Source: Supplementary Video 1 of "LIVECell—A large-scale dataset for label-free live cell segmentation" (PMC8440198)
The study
The authors built a large set of hand-annotated phase-contrast images of eight cell types in 2D culture, trained two neural networks on it to outline individual cells without a fluorescent label, and tested them on images not used for training.

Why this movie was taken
It is a visual check of both models on a separate culture of A172 cells (human glioblastoma line) expressing a nucleus-restricted red fluorescent protein; the red channel is not shown here. No drug treatment is described. Imaging was on an Incucyte S3 with a ×10 objective. Three panels show the same field: left, phase contrast (grey); middle, the same image with the "Anchor-free" model's output; right, with the "Anchor-based" model's output. Green marks the objects each model predicts as cells; it is computer-drawn, not fluorescence. The printed clock runs from 0 h to 112 h over 29 frames (4 h per frame if evenly spaced). The white scale bar's length is not stated.

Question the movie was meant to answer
How do the cell outlines drawn by each model compare with the cells visible in phase contrast, and with each other, through the culture?

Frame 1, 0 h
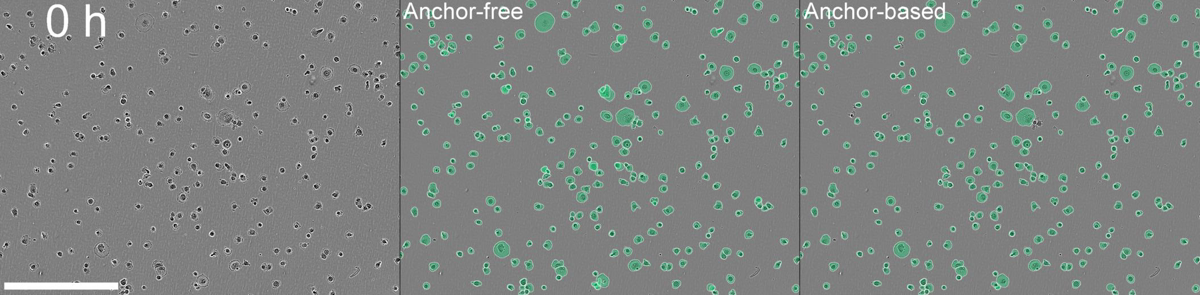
A172 cells are adherent human glioblastoma cells that normally settle onto plastic, grip it through integrin adhesions, and push out actin-driven lamellae. They then crawl and divide, rounding up for each mitosis, until they crowd one another. Phase contrast reads this through optical thickness: a rounded cell has a sharp bright halo, while a spread lamella almost vanishes into the background. The experiment therefore asks whether two segmentation models can follow cell borders as the culture changes over 112 h, with no drug described.

At 0 h the population is sparse and at an early stage of attachment, probably soon after seeding. Most cells are small, compact and separated by bare substrate. Many are still nearly round, but others have begun to spread, with a thin skirt around a denser centre or a short corner or taper. Few show long processes, so most have little obvious front-rear polarity. A few much larger, flattened discs may be early spreaders or polyploid cells, which glioblastoma lines often contain. Touching pairs and small clumps could be incompletely dissociated cells or chance neighbours.

Because the cells are compact and isolated, both models mark most of them similarly. The anchor-based model seems to leave a few small, dark bodies unmarked, possibly rounded cells or debris. Overlapping clumps are the harder case.

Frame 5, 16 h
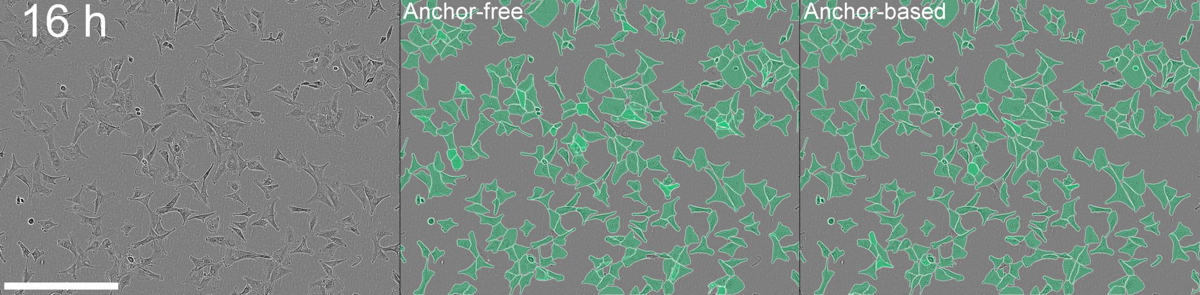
The A172 cells have attached and spread, turning compact bodies into thin, polarised cells. By 4 h many are spindles or triangles among neighbours that are still round, and by 12 h few compact cells remain. This timing fits integrin adhesions maturing while actin pushes lamellae outward; stress fibres pulling between adhesion sites would give the concave edges and pointed corners. The greater coverage probably comes mostly from each cell flattening, with any contribution from division unresolved.

From 8 to 16 h, spreading and probably crawling join cells into loose, irregular groups with bare substrate between them. Some very large cells still dwarf their spread neighbours, which favours genuinely oversized, possibly polyploid cells over mere early spreaders. The few remaining round bodies could be mitotic, dying or poorly attached.

Thin, touching cells now offer weak phase edges: the anchor-free model draws more overlapping outlines within groups, and it leaves a textured, apparently spread cell unmarked near the centre.

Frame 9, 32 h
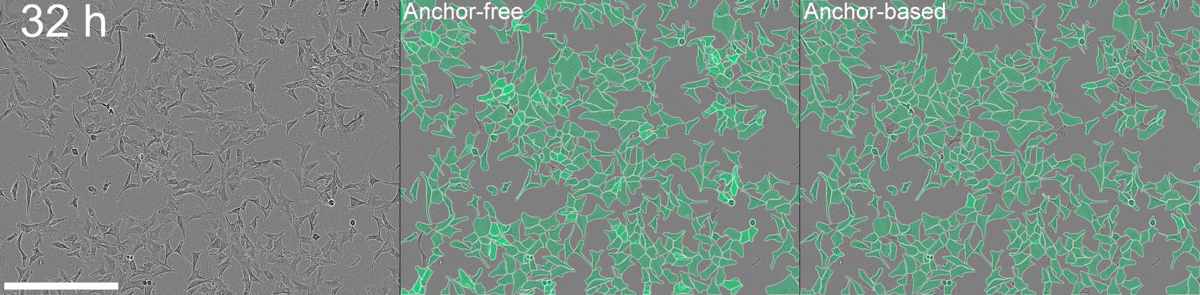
The A172 population has moved from spreading into proliferation. Round, sharp-edged cells roughly double at 24 h and stay about as frequent at 28 h, many as touching pairs, then fall back by 32 h. Paired bodies of similar size suggest recent division, so mitosis now looks likelier than death or poor attachment for many of them. Rounding usually lasts about an hour, so 4 h sampling catches only a fraction of divisions. A burst that rises and subsides may reflect a shared lag after plating, but one field cannot establish synchrony.

By 32 h the loose groups have joined into a network of more, mostly smaller cells, as expected if daughters respread beside their parents' neighbours; migration from outside the field may contribute. One oversized cell never rounds in these frames and keeps its area, yet it creeps about one cell width from 16 to 32 h. Its disc becomes notched where neighbours press in. A large, slow-cycling or polyploid cell would behave this way, and its movement shows it is still alive and motile.

Both models still skip some thin, textured cells, and the anchor-free model stacks more overlapping outlines where cells crowd.

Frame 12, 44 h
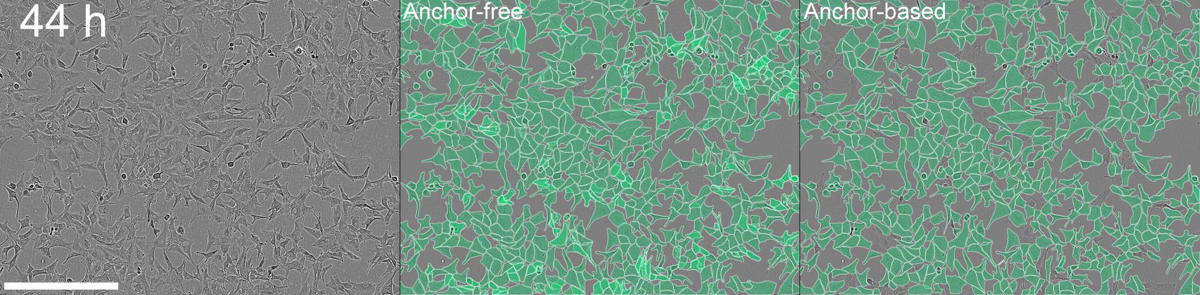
The A172 population keeps proliferating and is filling its remaining space. Round bodies stay few at 36 h, then more than double at 40 h and remain frequent at 44 h, many as touching pairs beside different neighbours. This second rise, about 16 h after the burst at 24 to 28 h, fits a population still dividing partly in step, although 4 h sampling of one field cannot prove it. Some small, dark clusters of round bodies could instead be dying cells.

Bare gaps narrow through each frame as daughters probably respread and border cells crawl inward, although a broad opening persists at one side. Cells facing gaps keep pointed, spindle or star-like shapes, while those inside groups are hemmed in and more compact. The tight polygonal mosaic partly reflects how the models draw shared borders, and does not show that these glioblastoma cells have formed epithelial-type junctions.

At 40 h the anchor-based model leaves a large, pale central cell unmarked that the anchor-free model outlines; both mark it at 36 h and again at 44 h. The cell was therefore present throughout and its weak phase edge was missed, so marked area underestimates true coverage.

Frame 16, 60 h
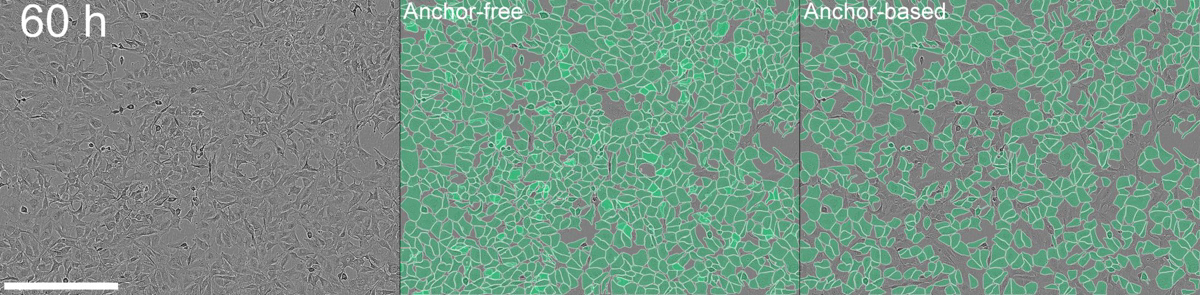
The A172 cells are nearing a continuous sheet. Bare gaps shrink in each frame from 44 to 60 h, leaving only about a tenth of the open area. The broad side opening stays large through 56 h and then loses about half its area by 60 h, when cells divide it into smaller bays that remain plainly bare. Continued division, shown by scattered round cells and doublets, probably supplies the cells, while edge cells spread and crawl inward. As free edges disappear, spindle and star shapes give way to compact, many-sided ones, probably because neighbours now block lamellae on most sides.

An irregular clump of small, haloed bodies appears at 56 h and is mostly gone at 60 h. It could be fragments of dying cells or several neighbours dividing together.

The models now diverge. The anchor-based model stays near 60% of the field from 48 to 60 h while the anchor-free model rises to about 86%. The anchor-based patches therefore hold more and more cells: by 60 h their texture is as strong as in marked areas, with dark ridges that are probably thin cells pressed together or overlapping. The anchor-free model fills most of them, with fewer stacked outlines than at 44 h. The anchor-based shortfall reflects lost edge contrast, not cell loss.

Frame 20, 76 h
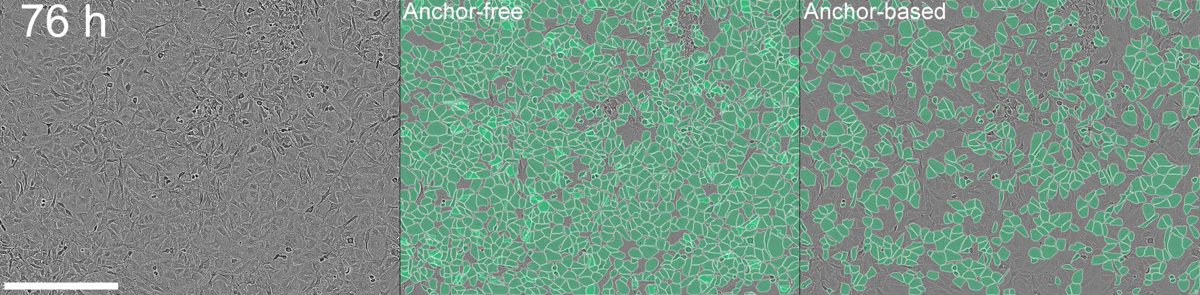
The A172 cells have closed the sheet and are now crowding within it. The side opening is still plainly bare at 60 and 64 h, narrows at 68 h and is gone by 72 h. Neighbours probably sealed it by spreading and crawling inward. Small round cells and doublets still appear among spread cells through 76 h, so confluence has probably not stopped division; glioblastoma cells often show weak contact inhibition, as reported for the LN18 line (PMC2810303).

With no free substrate left, added cells probably squeeze or slide over one another, giving the dark, streaky ridges between outlined cells. By 72 to 76 h, clusters of small, granular, refractile bodies gather near the centre and upper edge. They could be piled-up cells, dying cells or both.

The anchor-based model misses still more of this occupied area. The anchor-free model follows most of the sheet, but it too leaves parts of these clusters unmarked, where single-cell borders are hardest to define.

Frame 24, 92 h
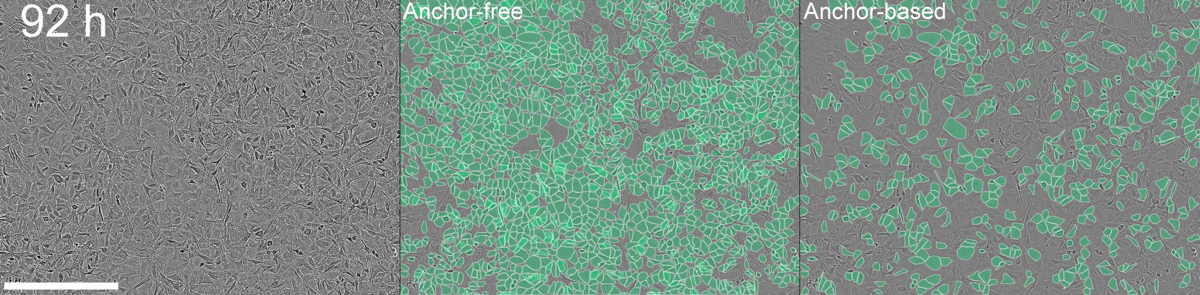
The A172 cells are packing more tightly within a sheet that already has no free substrate. Phase texture grows denser and streakier through 92 h, and the anchor-free model divides the sheet into smaller, more numerous outlines. Continued division into a fixed area probably explains this, since small round bodies still appear singly and in pairs, though the model could also be splitting single cells and some round bodies may be dying. The outline number rises only about 15% in these 16 h, far slower than before the gaps closed, so crowding may be slowing division; missed cells could also hold the count down.

The refractile clusters seen near the centre and upper edge at 76 h are less compact by 80 h and mostly dispersed by 84 h, when only a small refractile group lies at the upper edge. Their bodies may have respread, or dead cells may have floated off; lasting pile-up there now looks less likely.

Both models cover less of the sheet in every frame. The anchor-based model falls from about 47% to 30% of the field and the anchor-free model from about 84% to 76%, with clear holes from 84 h. These gaps contain fine, crossing fibrous texture, so they are probably thin, overlapping cells and processes lacking traceable borders, rather than bare substrate.

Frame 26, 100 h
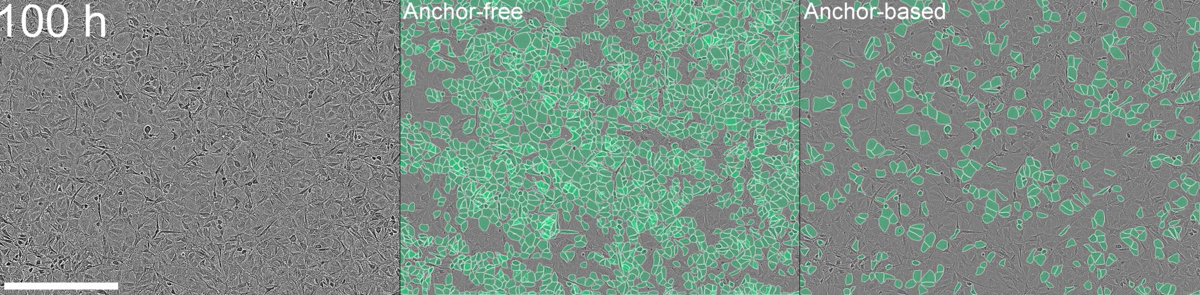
The A172 cells stay confluent, and the sheet itself changes little from 92 to 100 h. Its dense, streaky texture persists without an open gap, so crowded cells are probably shifting and sliding over one another rather than detaching.

The anchor-free model's holes support this. A broad one right of centre opens at 96 h and is largely re-outlined by 100 h, while others appear along the left margin. Fine, crossing fibres run through the 96 h hole, and a retracting sheet would have exposed smooth substrate. Small changes in overlap, thickness or focus probably push borders above or below what the model can trace. The holes therefore shift from place to place rather than marking lasting loss, although total coverage also falls, from about 76% to 70%.

Scattered round bodies remain, including an unusually large, haloed one left of centre at 100 h. It could be a large cell in mitosis or a dying cell; one frame cannot decide. The anchor-based model outlines still fewer cells, so its output cannot be read as density.

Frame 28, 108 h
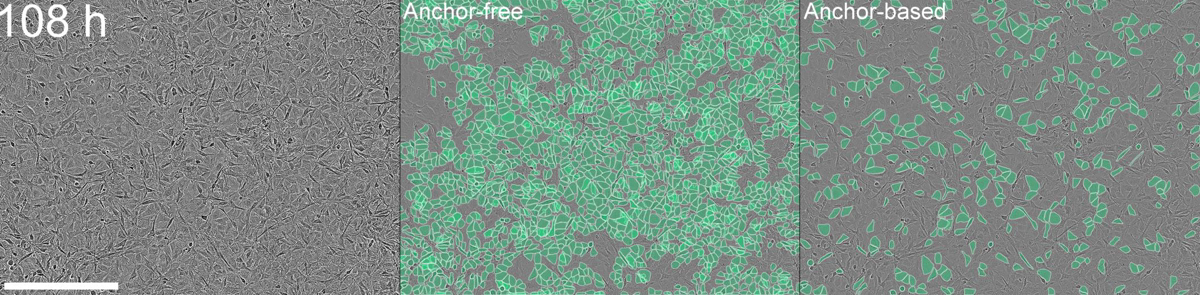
The A172 cells remain a crowded, confluent sheet, and their phase texture changes little from 100 to 108 h. Neighbours probably keep shifting and overlapping, with no sign of the sheet tearing or retracting.

One oversized, flattened cell near the upper left helps explain the anchor-free model's moving holes. The model outlines it at 100 h, but at 104 and 108 h a smooth, pale body of similar size and position lies largely unmarked inside a widened hole. It is probably the same cell, so a thin cell body with little edge contrast can be missed, as well as tangled processes. Meanwhile, cells in the lower-right hole of 100 h are largely re-outlined by 108 h.

The large haloed body at 100 h is no longer recognisable by 104 h, which fits either a completed mitosis and respreading or a dying cell that detached. Small round bodies persist elsewhere. The anchor-based model marks only scattered cells, dropping from about 23% to 19% of the field by 104 h and then holding to 108 h; one unchanged interval does not establish a plateau. The anchor-free model stays near 70%, with its gaps redistributed.

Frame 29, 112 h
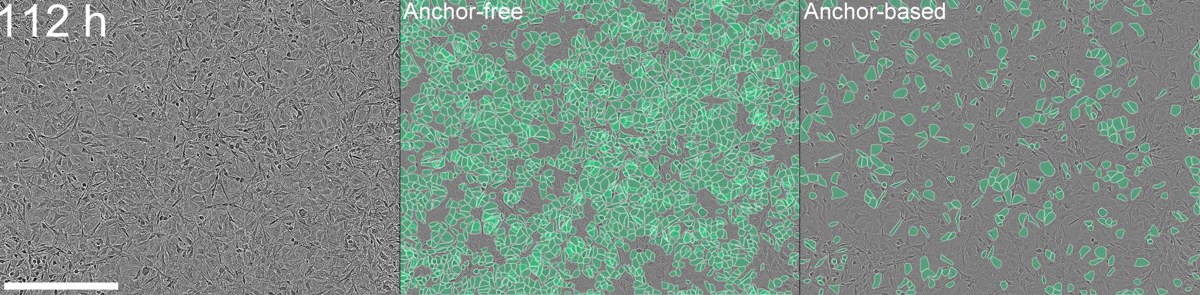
The A172 cells end the movie as a crowded, confluent sheet. Phase texture still runs through the field with no tear or retracting edge, and scattered small round bodies, dividing or dying, remain among the spread cells.

In the anchor-free panel, the broad left-margin hole of 108 h is largely filled with small, many-sided outlines, while the hole around the pale upper-left patch is less than half re-outlined and other gaps remain. So many cells could not have arisen at the left margin by division in 4 h. The field itself did not move between these frames, and outlines match as poorly as over earlier intervals in the crowded sheet. Cells sliding past one another and borders crossing the limit of what the model can trace are therefore the likelier causes. The smooth, pale patch is no longer clearly recognisable at its site, where narrower, darker bodies now lie; neighbours may have slid over that cell, but its identity remains unconfirmed.

The anchor-based model falls again, to about 17% of the field, so its decline has not ended, while the anchor-free model holds near 71%. Neither output alone measures cell number here: crowded, thin cells have borders that phase contrast reveals poorly, and the hidden nuclear label would be the better check.

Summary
A172 glioblastoma cells attach, spread, crawl and divide until neighbours limit their space. Integrin adhesions and actin-driven lamellae normally power the spreading; neither is labelled here. At 0 h the cells are compact, often round, and separated by bare substrate. By 12 to 16 h most have flattened into spindles or triangles. Covered area triples by 16 h while the number of outlines rises only about a tenth, so early coverage grows mainly through spreading.

Round cells and touching pairs then peak at 24 to 28 h, dip at 32 to 36 h and rise again at 40 to 48 h, consistent with partly synchronous division. The anchor-free outline number doubles about every 23 h from 16 to 60 h. Gaps narrow until little bare substrate remains at 60 h, and the last broad opening closes between 68 and 72 h. Cells facing gaps stay pointed, while enclosed cells become compact, probably because neighbours block their lamellae.

After closure, phase texture becomes denser and streakier, quickly to about 92 h and more slowly to 112 h, suggesting crowding and overlap from continued division. The sheet stays confluent, with no tear or retraction. Round bodies persist, but dividing and dying cells cannot be separated reliably.

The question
The movie answers this partly. While cells are separate (0 h), both models mark most visible cells similarly. At 32 h they still broadly agree, although both miss some thin cells and the anchor-free model stacks overlapping outlines. They diverge from about 40 h: the anchor-free and anchor-based models cover about 61% and 54% of the field at 40 h, 86% and 61% at 60 h, 84% and 47% at 76 h, and 71% and 17% at 112 h. The anchor-free model peaks near 72 h, then leaves shifting holes and levels off near 70% from 96 h. Areas missed late by either model have cell texture far stronger than bare substrate. In the companion A549 movie both models also lose coverage late, the anchor-based one further. The anchor-free model therefore covers the crowded culture better, but greater coverage does not prove correct borders. Without the nuclear channel or hand-drawn outlines, accuracy late in culture remains unresolved.

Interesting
First, a few cells are far larger than their neighbours at 0 h, and some oversized cells persist after the others spread. One kept its size without visible rounding through 32 h while creeping about one cell width. Polyploid cells made up at least 5% of low-passage lines from ten glioblastomas in other work (PMC5923373), so these may be polyploid, slow-cycling cells; I am moderately confident about the size difference, but not about ploidy. DNA-content imaging with lineage tracking would test this.

Second, round cells and doublets persist after closure at 72 h, while texture thickens. This could mean weak contact inhibition and overlapping growth, with moderate confidence, but outline number rises much more slowly after closure, so crowding may partly restrain division or hide cells from the model. EdU and phospho-histone H3 staining, a death marker and confocal sections would separate division, death and layering.

Third, refractile clusters gather near the centre and upper edge by 76 h, then mostly disperse by 84 h. They could be transient crowding with respreading, or local death followed by detachment; my confidence in either is low. Imaging every 5 to 10 minutes with a nuclear label and a caspase reporter would distinguish them.

